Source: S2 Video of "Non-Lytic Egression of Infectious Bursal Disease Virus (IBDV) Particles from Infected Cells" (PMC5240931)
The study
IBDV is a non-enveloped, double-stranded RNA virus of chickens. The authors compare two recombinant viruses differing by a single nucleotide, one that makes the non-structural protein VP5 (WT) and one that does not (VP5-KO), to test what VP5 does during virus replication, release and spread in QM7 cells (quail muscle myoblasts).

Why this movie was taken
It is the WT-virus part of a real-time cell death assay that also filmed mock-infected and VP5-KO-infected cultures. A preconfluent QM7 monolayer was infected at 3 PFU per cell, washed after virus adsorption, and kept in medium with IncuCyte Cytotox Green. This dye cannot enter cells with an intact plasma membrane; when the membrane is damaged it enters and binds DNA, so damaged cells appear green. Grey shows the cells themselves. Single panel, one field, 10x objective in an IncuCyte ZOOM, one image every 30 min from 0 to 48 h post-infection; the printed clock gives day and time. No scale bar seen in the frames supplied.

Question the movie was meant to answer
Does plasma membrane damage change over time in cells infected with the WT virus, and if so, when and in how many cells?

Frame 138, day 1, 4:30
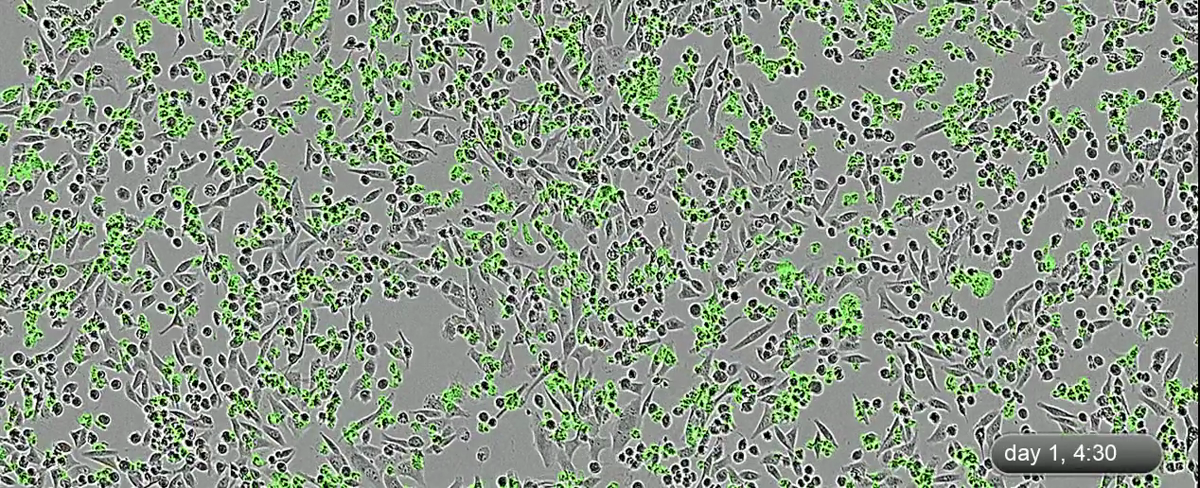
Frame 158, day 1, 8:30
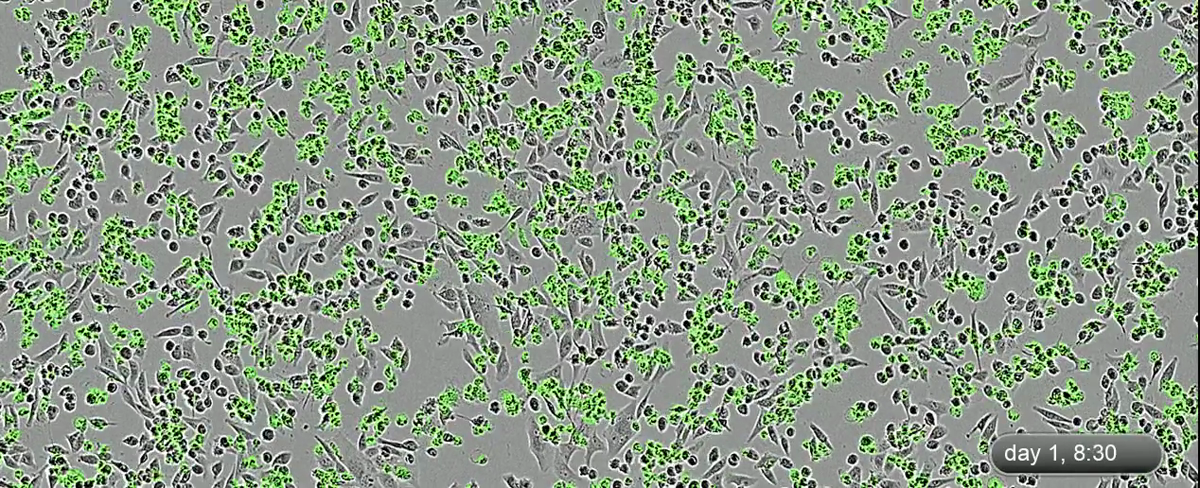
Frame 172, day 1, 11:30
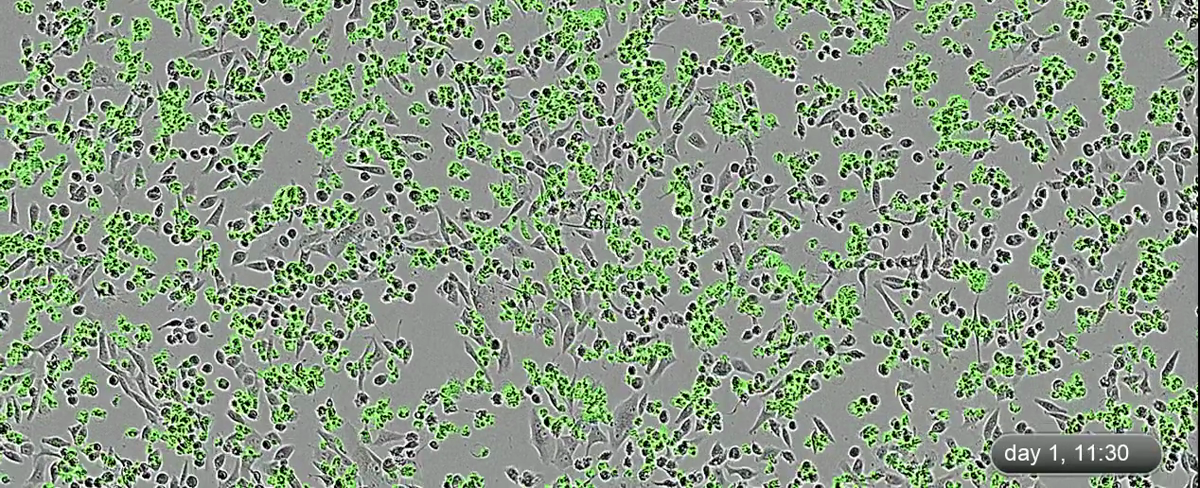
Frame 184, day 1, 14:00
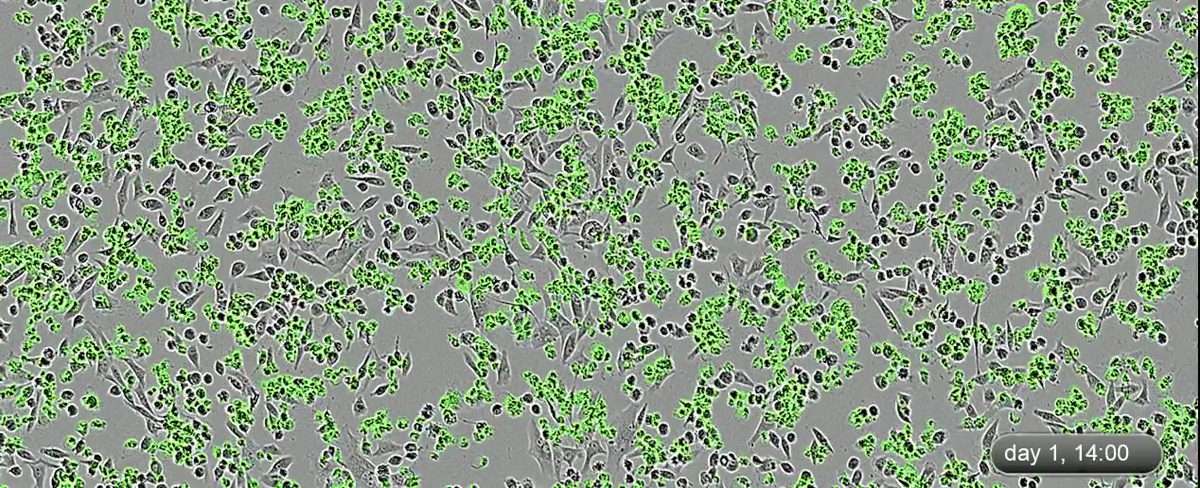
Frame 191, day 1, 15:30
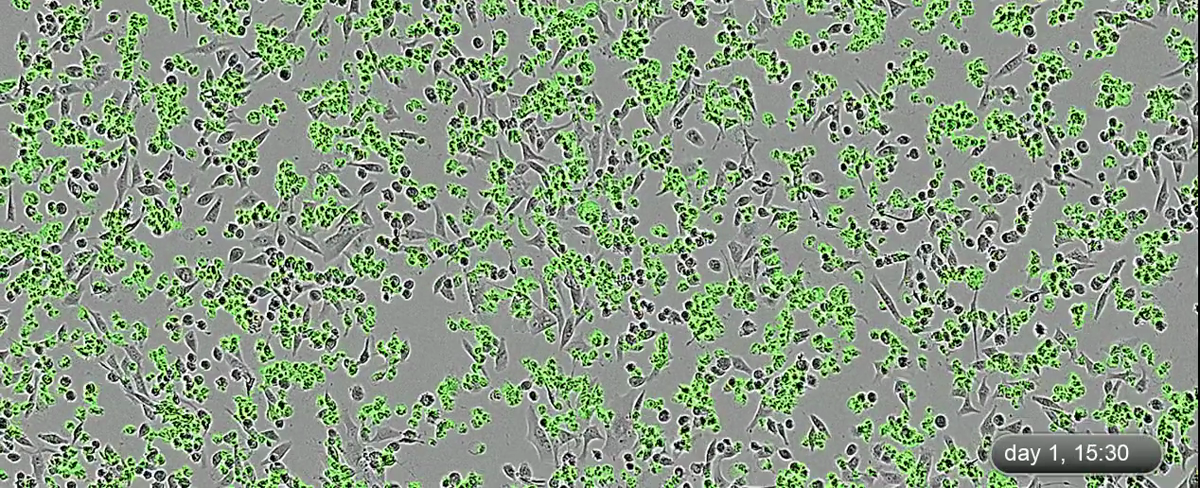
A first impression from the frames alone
Rounding and blebbing can reverse in the WT-infected culture without dye entry. Seen: one cell that was round and sealed for about ten hours spreads again between 4:00 and 5:30 on day 1. Another is spiky, then smooth, beaded at 16:30-17:00, angular by 19:00 and flat by 20:30, and stays dye-free. Established: recovery after apoptosis-like blebbing (anastasis) is known in other cells, and actomyosin blebbing can occur without death. Inference: some infected cells may pass into and out of a contractile state, perhaps as survival signalling or viral anti-apoptotic activity competes with death signals. Rounding is therefore not a safe death score here. The infection status of these cells is unknown.

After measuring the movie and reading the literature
Some rounded cells in virus-infected cultures flatten again
In one film of quail muscle cells infected with a bird virus, four followed cells that had been round or blebbing for ten hours or more changed back towards a spread shape without taking up the death dye at the time, but one of them died about ten hours later and it is unknown whether any was infected.

First, what is missing. These films cannot show whether the reversing cells were infected, had active caspases, or were in division. The mock comparison (0 of 24 sampled rounded cells) uses windows under ten hours in a dense layer, so it cannot rule the behaviour out in uninfected cells. My automatic search failed to pick out the known cells among its top candidates.

What is seen: 4 of 4 selected WT cells, followed every half hour, left a long rounded or blebbing phase without taking up dye at the time. They were chosen because they reversed, so no rate follows.

The large cell was a flat giant cell until 16 h, round from 17.5 h for about ten hours, and flat by 29.5 h. The first reader did not follow its end: it contracted at 33.5 h, swelled, and filled with dye between 38.0 and 38.5 h (0% to 84% green pixels). Its recovery was a pause.

The beaded cell blebbed from about 25 h, calmed near 31 h, blebbed again, was smooth at 38.5-40 h, beaded at 40.5-41 h, then looked angular and flat from 44.5 to 48 h, unstained at its centre. Loss of blebs is clear; its outlined area did not grow, so spreading rests on the eye.

The best spreading case is an added cell, alone and compact from 17.5 to 32.5 h, then star-shaped and elongated, with a rough area gain. A fourth spread from 36 to about 42.5 h; its fate is unclear.

The VP5-KO film holds two probable cases with shorter round phases. They argue against a need for VP5 but do not settle it.

Cause: the giant cell's ring-like nuclear bodies vanished just before rounding and many granules followed flattening; a mock giant cell that entered similarly split after about three hours. Failed division fits better than recovery from apoptosis, but rests on one cell. For the others, reversible contraction is a description, not a mechanism.

The paper does not describe this, and its death curve counts dye-positive cells, so it is unaffected. Vaccinia-infected cells are known to contract, bleb and respread, and to cycle. Only the IBDV setting and the long duration are left as new.

The practical point stands for the counted cells: rounding or blebbing alone did not mean death, and flattening did not guarantee survival.

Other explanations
1. Anastasis (recovery after executioner caspase activation). For: rounding, blebbing and respreading match; IBDV activates caspase-3 in cultured cells (abstracts). Against: no caspase evidence; the stimulus is not removed, and most cells left in the toxin died in the anastasis protocol. About 15%.
2. Uninfected or late-infected cells stressed by dying neighbours, spreading into cleared space. For: some spread as space opens. Against: cell 2 and WT (121,186) were already mostly isolated while round. About 35%, compatible with A; not excluded.
3. Neighbour replacement or tracking error: under 5% for cell 2 and WT (121,186), about 5% for cell 1's flattening, about 25% for the KO cases.
4. Ordinary division. Against: 10 h or more, no split. Under 10%; for cell 1 only a prolonged, failed form fits.
5. Cell 2 lost its blebs but never truly respread. For: no area gain. Against: it looks angular and flat in every image from 44.5 h. About 25%.
6. Focus, drift or display change: neighbours in the same crops unchanged. Under 3%.
7. A reversal that requires VP5 survival signalling: disfavoured by the two probable KO cases, but not excluded. Under 15%.

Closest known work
Nearest, opened: PMC5425256 (passages). Vaccinia virus in HeLa and U-2 OS: live imaging shows contraction and blebbing, maximal at about 3 h 40 min, after which infected cells respread; described as independent of apoptosis and driven by F11, RhoC and ROCK. Same: reversible contraction and blebbing in an infected culture. Differs: early, synchronous, known viral protein; here late, long, few cells, infection status unknown.
PMC6249643 (passages): vaccinia-infected cells go through shrink-and-recover phases over 8 h. Same: cycling. Differs: virus, time scale, infection reporter.
PMC5655817 (passages): anastasis after wash-out, with caspase evidence. Differs: neither here.
Abstracts only: PMC12877012 (photoreceptor line recovering from rounding and blebbing), PMC4562906 and PMC2834648 (mitotic arrest, slippage), PMC12968265 and PMC13471472 (IBDV, caspase-3, gasdermin E).
Left as new: only the setting, an IBDV-infected culture, and the length of the round phase. No IBDV or birnavirus report of it was found (open literature only).

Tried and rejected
- Automatic search for round-to-flat reversals by local contrast: hundreds of candidates in every film including mock (321 WT, 337 KO, 434 mock in the second version), and neither known cell appeared among the 22 top WT candidates shown. It failed its positive control and says nothing about rate or absence.
- Other cells tried as cell 2, at (522,206) and (690,155): not the described cell.
- KO (625,310): judged a division. KO (1095,373) and (530,398), WT (963,181), (1102,306) and (367,234): crowded or ambiguous, not counted.
- Many other rounded WT and KO cells in the samples stayed round, stained or were lost from view; not tallied.
- WT versus KO frequency: not possible, because the samplers also picked cells that were already spread.

